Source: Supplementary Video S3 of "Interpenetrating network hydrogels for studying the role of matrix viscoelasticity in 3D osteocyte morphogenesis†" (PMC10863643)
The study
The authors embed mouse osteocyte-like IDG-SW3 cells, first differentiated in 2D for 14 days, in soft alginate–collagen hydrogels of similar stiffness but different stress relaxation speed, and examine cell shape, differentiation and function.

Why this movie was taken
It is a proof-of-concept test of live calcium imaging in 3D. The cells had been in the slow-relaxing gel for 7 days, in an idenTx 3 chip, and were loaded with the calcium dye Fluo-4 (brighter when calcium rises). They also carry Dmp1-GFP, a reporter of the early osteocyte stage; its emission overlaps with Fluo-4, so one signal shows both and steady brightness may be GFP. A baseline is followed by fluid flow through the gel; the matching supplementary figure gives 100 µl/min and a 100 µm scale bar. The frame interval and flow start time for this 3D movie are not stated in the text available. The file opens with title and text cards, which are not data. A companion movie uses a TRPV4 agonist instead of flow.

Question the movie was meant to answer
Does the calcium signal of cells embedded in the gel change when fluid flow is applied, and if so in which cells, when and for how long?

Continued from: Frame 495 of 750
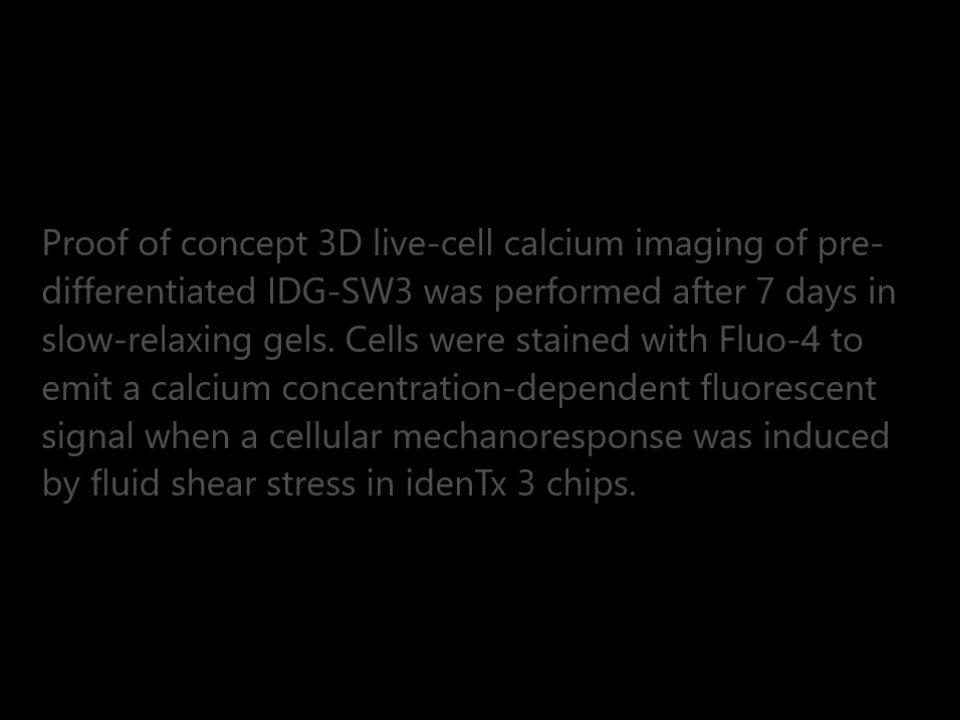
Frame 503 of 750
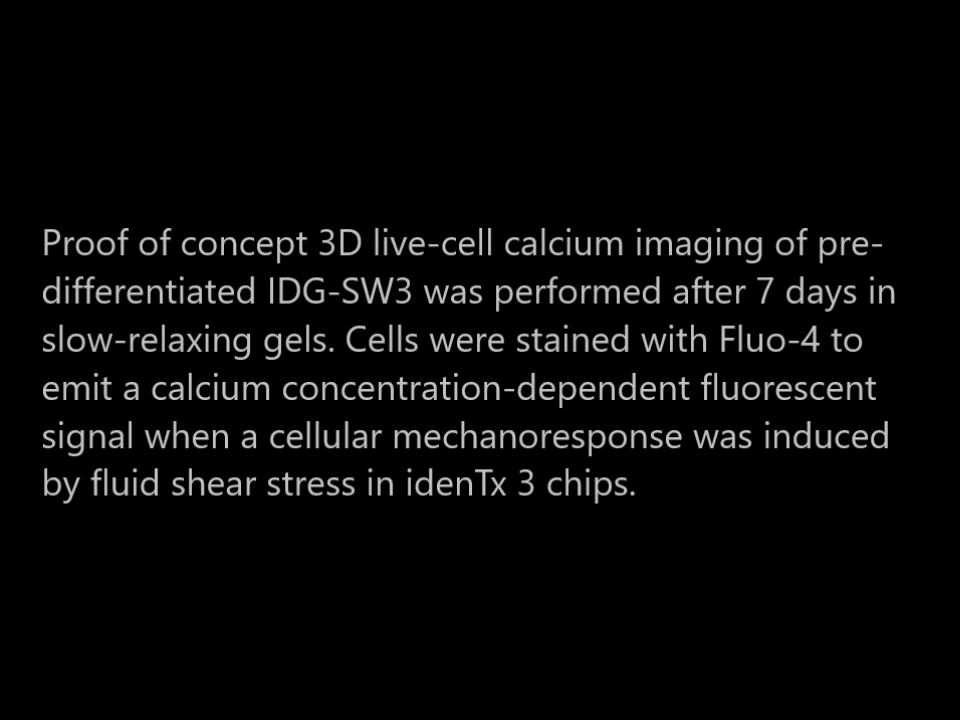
The cells are still out of view, so this interval adds nothing about their calcium. The explanatory card is only fading in, and its brightening carries no Fluo-4 signal.

The card describes the signal as dependent on calcium concentration, but in these cells that holds only for the Fluo-4 part. Dmp1-GFP adds a steady background that does not follow calcium, so the same calcium rise would give a smaller fractional change in a strongly GFP-positive cell, and none at all in a saturated one. This matters for who appeared to respond: the clear transients came from faint cells. That need not mean that cells with low Dmp1 expression, perhaps less mature, are more mechanosensitive; they may simply be where a transient is easiest to see. A calcium indicator spectrally separate from GFP would let response be compared with Dmp1 level cell by cell.

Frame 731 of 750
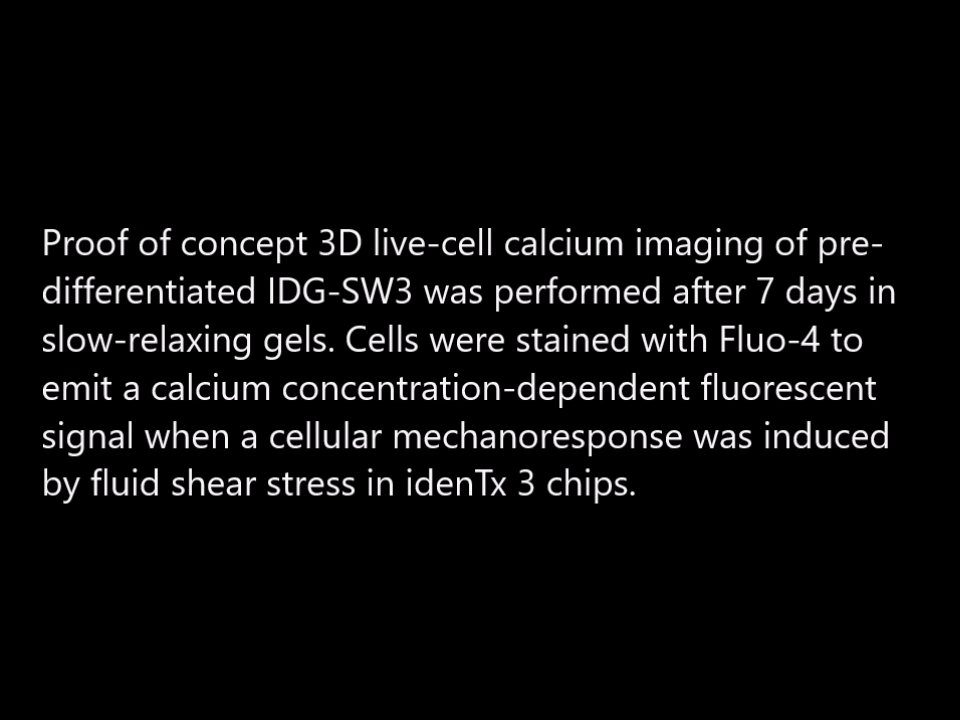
The cells do not return to view, so the record of their calcium ends at about 04:57; the card only reaches full brightness and stays there.

The movie's answer is therefore limited: calcium probably rose briefly in five faint or moderate cells, beginning 15–30 seconds after flow onset, with repeats in three of them and continued spiking in one, while most cells gave no readable response. The lack of spread between cells fits their state in this gel. Osteocytes in bone pass signals through connexin 43 gap junctions where their processes touch, and through released ATP. These rounded cells show few processes, so contacts are probably scarce, and perfusion could dilute any ATP they release.

Silence also does not show that a cell cannot respond. A TRPV4 agonist bypasses mechanical loading, yet in the companion movie only about nine cells among more than 250 in view show a clear large rise, each lasting from about 20 seconds to minutes rather than 3–6 seconds. So weak force transfer alone probably does not explain the many silent cells; low channel expression, a high Dmp1-GFP background, saturation or poor cell condition could each contribute.

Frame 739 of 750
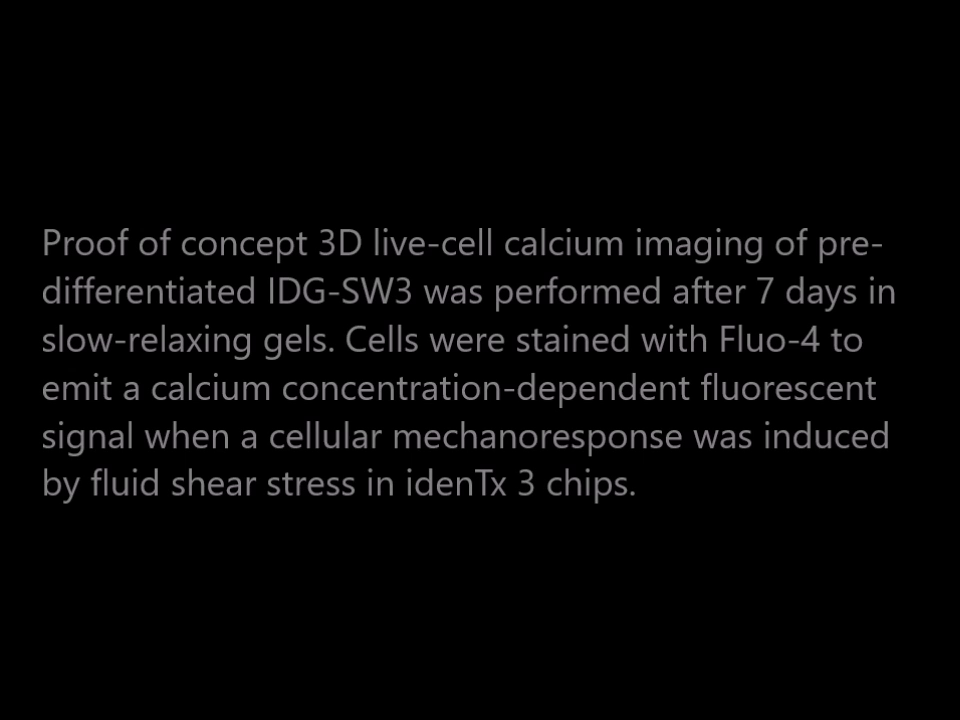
The cells are not in view and no new calcium signal is recorded. Only the closing card fades out evenly, so the dimming says nothing about Fluo-4 or Dmp1-GFP.

The evidence still stops at about 04:57: five cells probably raised calcium in brief spikes soon after flow began; four then stayed quiet under continuing perfusion, and one kept firing now and then. Because every cell shown was in a slow-relaxing gel, the movie cannot tell whether matrix relaxation shaped that response. A faster-relaxing gel could let cells extend more processes, giving them more places to sense drag, but it would also shed stress sooner after the initial stretch, perhaps shortening the pull on membrane channels and integrins. These effects could oppose each other. Imaging both gels under the same flow, with local strain and cell shape measured, would help separate them.

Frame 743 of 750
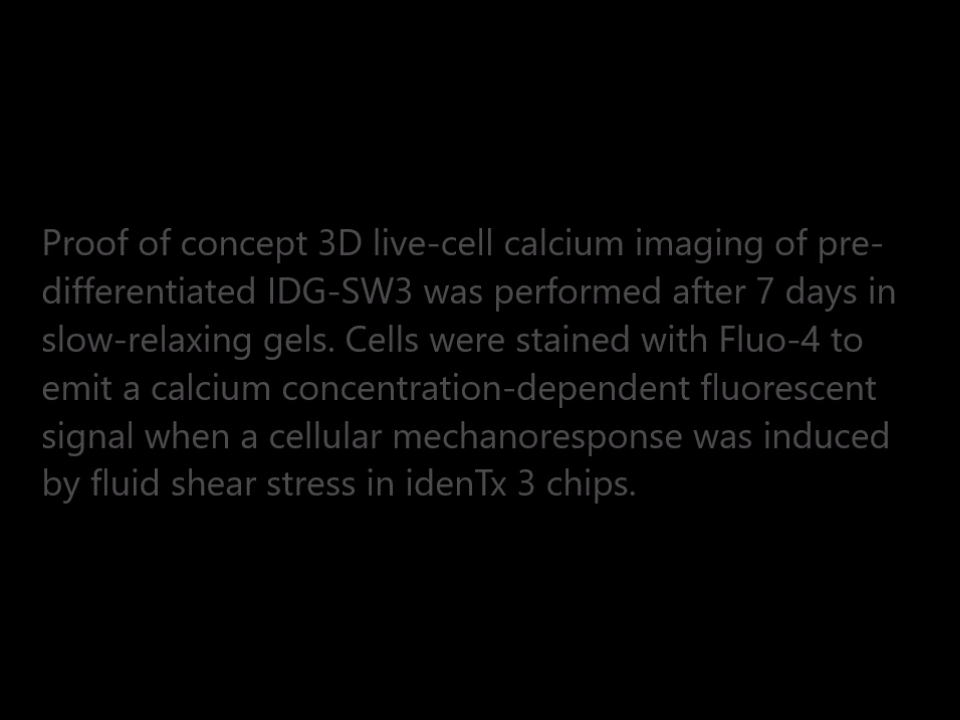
The cells remain out of view, so this interval adds no calcium data; the closing card is only fading further, and its dimming is not a loss of Fluo-4 or Dmp1-GFP signal.

The timing of the recorded transients leaves one question about mechanism. Mechanosensitive channels such as Piezo1 open within milliseconds of membrane stretch in other cells, yet the five responders sat at their baseline brightness for at least 12 seconds after the flow label appeared and then first peaked at 15–30 seconds, each rise taking only an image or two. In the companion movie of flat, branched cells of the same line under direct 2 Pa shear, many cells begin to rise within about 3–10 seconds. The embedded cells' delay may therefore lie in a gradual build-up of pressure and drag within the gel, or in a slower biological step such as ATP release followed by purinergic receptors and IP3-driven store release. This is only a guess: the loads differ, the label may not mark the exact start of flow, and a focus shift at onset could have masked a small early rise. Blocking purinergic receptors or emptying the stores would help test it.

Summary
Osteocyte-lineage cells can turn mechanical load into brief cytosolic calcium rises: in other preparations, calcium entry, released ATP and internal stores drive repeated spikes (PMC5859015), and pumps end each one. Here, IDG-SW3 cells in a slow-relaxing gel stayed mostly rounded with few visible processes, and their resting brightness varied widely, probably through a mixture of Dmp1-GFP, dye load, depth and calcium. During the static baseline of almost one minute, imaged every 3 seconds, no clear spike was seen. At flow onset, around 01:00, the gel carried the cells roughly 17–50 µm and stretched their spacing by about 5%, so they probably felt matrix strain as well as fluid shear. From 01:15, five faint or moderate cells spiked, three of them more than once; most peaks lasted 3–6 seconds, as expected of Fluo-4 but not of GFP. No signal spread to neighbours. Four of the five were quiet again by about 02:00, but one mid-field cell fired further spikes between 03:12 and 04:45, while flow continued and the gel was almost still.

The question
The movie answers this partly. Calcium probably rose in five scattered cells of about 90, first peaking 15–30 seconds after the flow label appeared. Most peaks lasted 3–6 seconds; one cell in the crowded group took about 20 seconds to recover. Frames 181–239 show the quiet baseline, frame 241 the onset displacement, frames 256–300 the cluster of transients, and frames 373–418 and 466 the later spikes of the single repeating cell. Most cells gave no readable response, and about 20 saturated cells could have hidden one. Sudden brightness changes at onset cannot be assigned to calcium because cells probably shifted through focus. With five responders, a short baseline and no flow-off period, the movie supports a link to flow but cannot prove it or separate shear from strain. The first flow image is also repeated at 01:03, so a gap between two recordings may hide the true moment of onset.

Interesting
First, the responders differed. Four fired only in the first minute, just after the gel was displaced and stretched, and may sense a change in load; one kept firing with strain nearly steady, as if sustained drag or a self-renewing store cycle drove it. The displacement and the timing are measured; their causes are a guess. Repeated flow steps, compared with gel stretch without perfusion, would test it.

Second, first peaks came 15–30 seconds after onset, slower than direct channel opening and slower than the 3–10 seconds at which many flat cells in the 2D flow movie begin to rise. Slow pressure build-up in the gel, ATP signalling or store release could explain this. Confidence is low because the loads differ and the exact start of flow is uncertain. Faster volumetric imaging with purinergic blockers or emptied stores would help. In the agonist movie, by contrast, about nine of more than 250 cells show large rises lasting from 20 seconds to minutes, so short spikes are not simply all these cells can produce.

Third, some cells kept a different brightness after onset: about a dozen of 70 brightened by more than half, some to saturation, while a few dimmed. Focus shift is the likeliest cause, but sustained calcium elevation in some cells is possible. Confidence in a biological cause is low. A ratiometric calcium indicator, spectrally separate from GFP, with volumetric tracking and a viability dye would separate focus, calcium and damage.

